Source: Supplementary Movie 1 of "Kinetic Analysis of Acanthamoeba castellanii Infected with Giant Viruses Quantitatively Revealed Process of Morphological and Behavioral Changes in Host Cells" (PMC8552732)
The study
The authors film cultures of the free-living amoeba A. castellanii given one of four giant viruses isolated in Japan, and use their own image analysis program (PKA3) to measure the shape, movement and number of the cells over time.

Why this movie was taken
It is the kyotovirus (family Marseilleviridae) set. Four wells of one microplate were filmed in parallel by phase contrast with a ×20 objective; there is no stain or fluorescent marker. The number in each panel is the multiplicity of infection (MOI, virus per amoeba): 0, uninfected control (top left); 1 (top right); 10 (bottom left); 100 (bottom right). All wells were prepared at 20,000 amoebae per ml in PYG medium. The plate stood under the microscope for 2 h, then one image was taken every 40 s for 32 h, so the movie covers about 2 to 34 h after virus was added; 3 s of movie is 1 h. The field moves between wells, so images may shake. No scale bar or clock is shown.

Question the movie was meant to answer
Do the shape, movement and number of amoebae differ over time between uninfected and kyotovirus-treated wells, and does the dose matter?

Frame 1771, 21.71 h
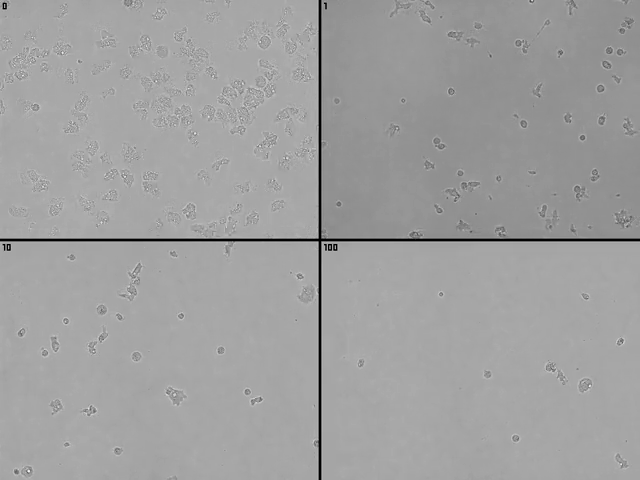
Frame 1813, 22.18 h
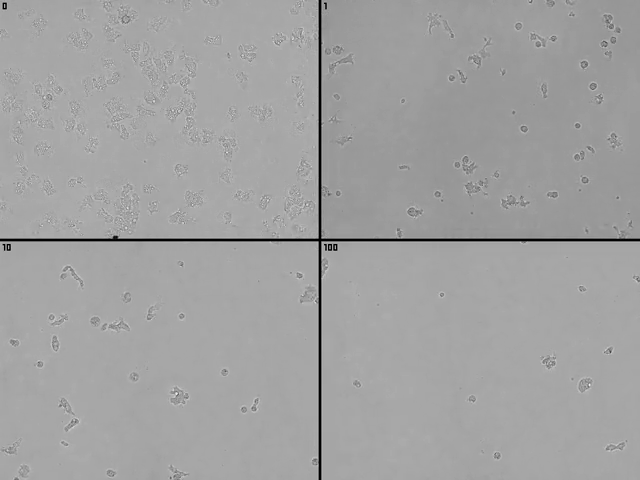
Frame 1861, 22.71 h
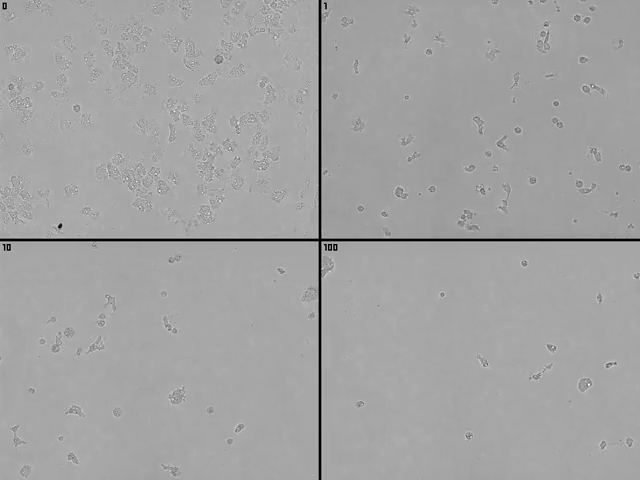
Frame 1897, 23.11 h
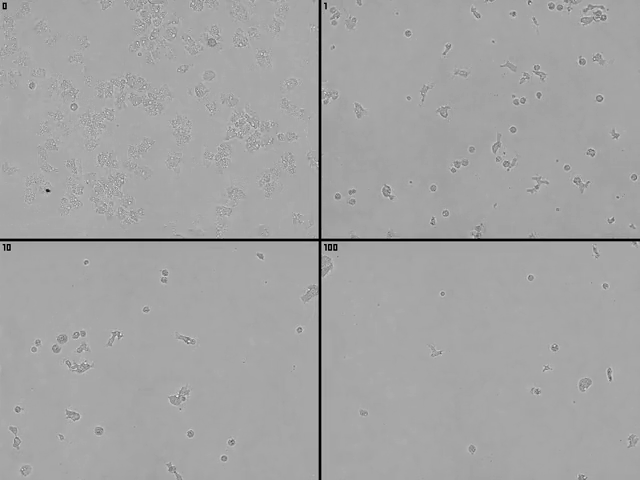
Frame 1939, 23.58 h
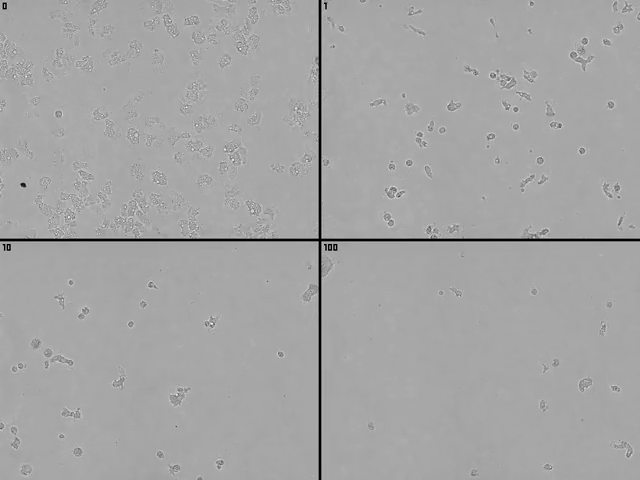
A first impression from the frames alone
Many rounded amoebae sit as touching round doublets, possibly daughters that never separated. In the frames, from about 19.4 h and more often from 21 h, smooth round MOI 1 cells often appear as two similar bodies in contact (clear at 21.20, 22.18, 22.71 and 33.08 h). At MOI 100 some pairs drift together. The notes treat rounded cells as singles or loose clumps. Established knowledge: amoeboid cells often finish separating by crawling apart. Inference: if virus disables traction late in division, daughters would round up side by side, so part of the growth block could be a failure to separate rather than a failure to enter division. Chance contact and carriage by flow are the main alternatives.

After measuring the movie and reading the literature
Round infected amoebae touch; sister origin not supported
Rounded, virus-treated amoebae often sit in touching twos, threes and chains; where the start could be followed (13 of 69 and 13 of 28 contacts in two wells) separate cells had met, but the start of most contacts in the main well could not be seen.

Two tests the sister-cell idea needs could not be run: nuclei and membrane are unstained, and I found no ordinary division to serve as a positive control (0 of 3 hits). What follows can weaken that idea, not exclude it.

The observation holds. Rounded amoebae in the kyotovirus wells sit in touching pairs, and also in threes, chains and clusters. At MOI 1 there were 4.2 contacts per frame against 1.8 for random placement at 19-26 h, and 5.3 against 1.9 later; at MOI 10, 1.4 against 0.65 late. These are upper estimates, because irregular cells are sometimes counted as two bodies. Other virus movies show some excess, unevenly, and their pairs were not hand-checked. Uninfected wells were not counted. The MOI 100 pairs near 13 h were not confirmed.

How do pairs start? Separate bodies meet in plain view at all three doses. Automatic tracing found both partners apart beforehand in 13 of 28 contacts at MOI 10, but only 13 of 69 at MOI 1. Meeting is therefore shown as a route, not as the majority route at MOI 1. I viewed 51 MOI 1 contacts without a tracked meeting: none shows one round cell becoming two. Many of those pairs already existed when first detected, so this is limited evidence. Groups rearrange and shed pairs, and 17 of 69 and 12 of 28 contacts later parted.

Size argues against sisters. Pair members match single rounds in radius (3.06 and 3.12 px), and partners are uncorrelated (r=0.007, 82 repeated pair measurements), though the measure repeats at r=0.76-0.79.

Some facts favour the original idea. Two pairs stayed together about two hours, and neither origin could be settled; one leaves a tangle near a bridged cell. The paper itself says that division often fails after bridge formation. But neither of two bridged pairs that I followed became a round doublet in view.

My reading is that cells without traction are carried together and stay in contact for a while (about 65%). What holds them is untested; weak adhesion is inferred from the excess and persistence. A minority of unseparated daughters remains possible (about 10%).

Figures 1-4, 8 and 9 and the supplement neither plot nor describe round pairs. The group's earlier paper says amoebae sometimes adhere and act as one particle. What is left as new is the contact count and the tracing, in one well per dose. The finding is real, modest, and its proposed cause is not supported.

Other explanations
(1) Daughters that failed to separate: about 10% that this explains a substantial minority of MOI 1 pairs; about 3% that it explains most. For: pairs A and B last about two hours; A may begin from one body at the field edge (1601-1606), B leaves a tangle near a bridged cell (1611-1676), both unresolved. Bridged cells occur at MOI 1. Against: 0 of 51 viewed onsets shows a split, no size likeness, odd-numbered groups and partner exchange; 0 of 2 bridged pairs followed (1596-1691) became a round doublet in view. Not decisive: many of the 51 pairs predate the window and there is no division positive control. (2) Chance contact without sticking: about 15%. For: false positives inflate the excess; jittered and random expectation nearly reach the count in several wells. Against: pairs persist for up to about 2 h. (3) Cells already clustered while motile, then rounding: about 7%, and may contribute to the 37 one-prior onsets. (4) Detector error: explains some candidates, not the pairs in a check.

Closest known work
Nearest: PMC6988830 (opened), the same group's PKA3 study including kyotovirus: normal amoebae sometimes adhere to each other and behave as one particle, coded as 'multiplicity'. Left as new: counts of contacts among rounded cells against random placement, and tracing of their starts. PMC7374626 (opened): uninfected A. castellanii rounds, cleaves and separates without a bridge; multinucleate cells divide through stretched bridges; adhesion is needed to tear daughters apart. Same premise as the proposed cause, no virus. PMC7966940 (opened): lineage B viruses cause bunches, kyotovirus (lineage A) does not; the small groups here are not such bunches. PMC6336878 (search result only): Tupanvirus-infected cells aggregate with uninfected cells. PMC8552732: source, opened.

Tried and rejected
Search for single rounds turning into doublets, wells 0 and MOI 1, frames 301-1000 (time-limited): 3 hits, 0 of 3 a division. So there is no working positive control for division. Strict doublet tracks: many, mainly at MOI 10, were irregular single cells. Drift correction was coarse, so several traces ran out of the field. First parallel run gave no output. Nuclear or membrane staining, needed to settle a shared bridge, cannot be done on this movie; frames closer than 200 s were not available.

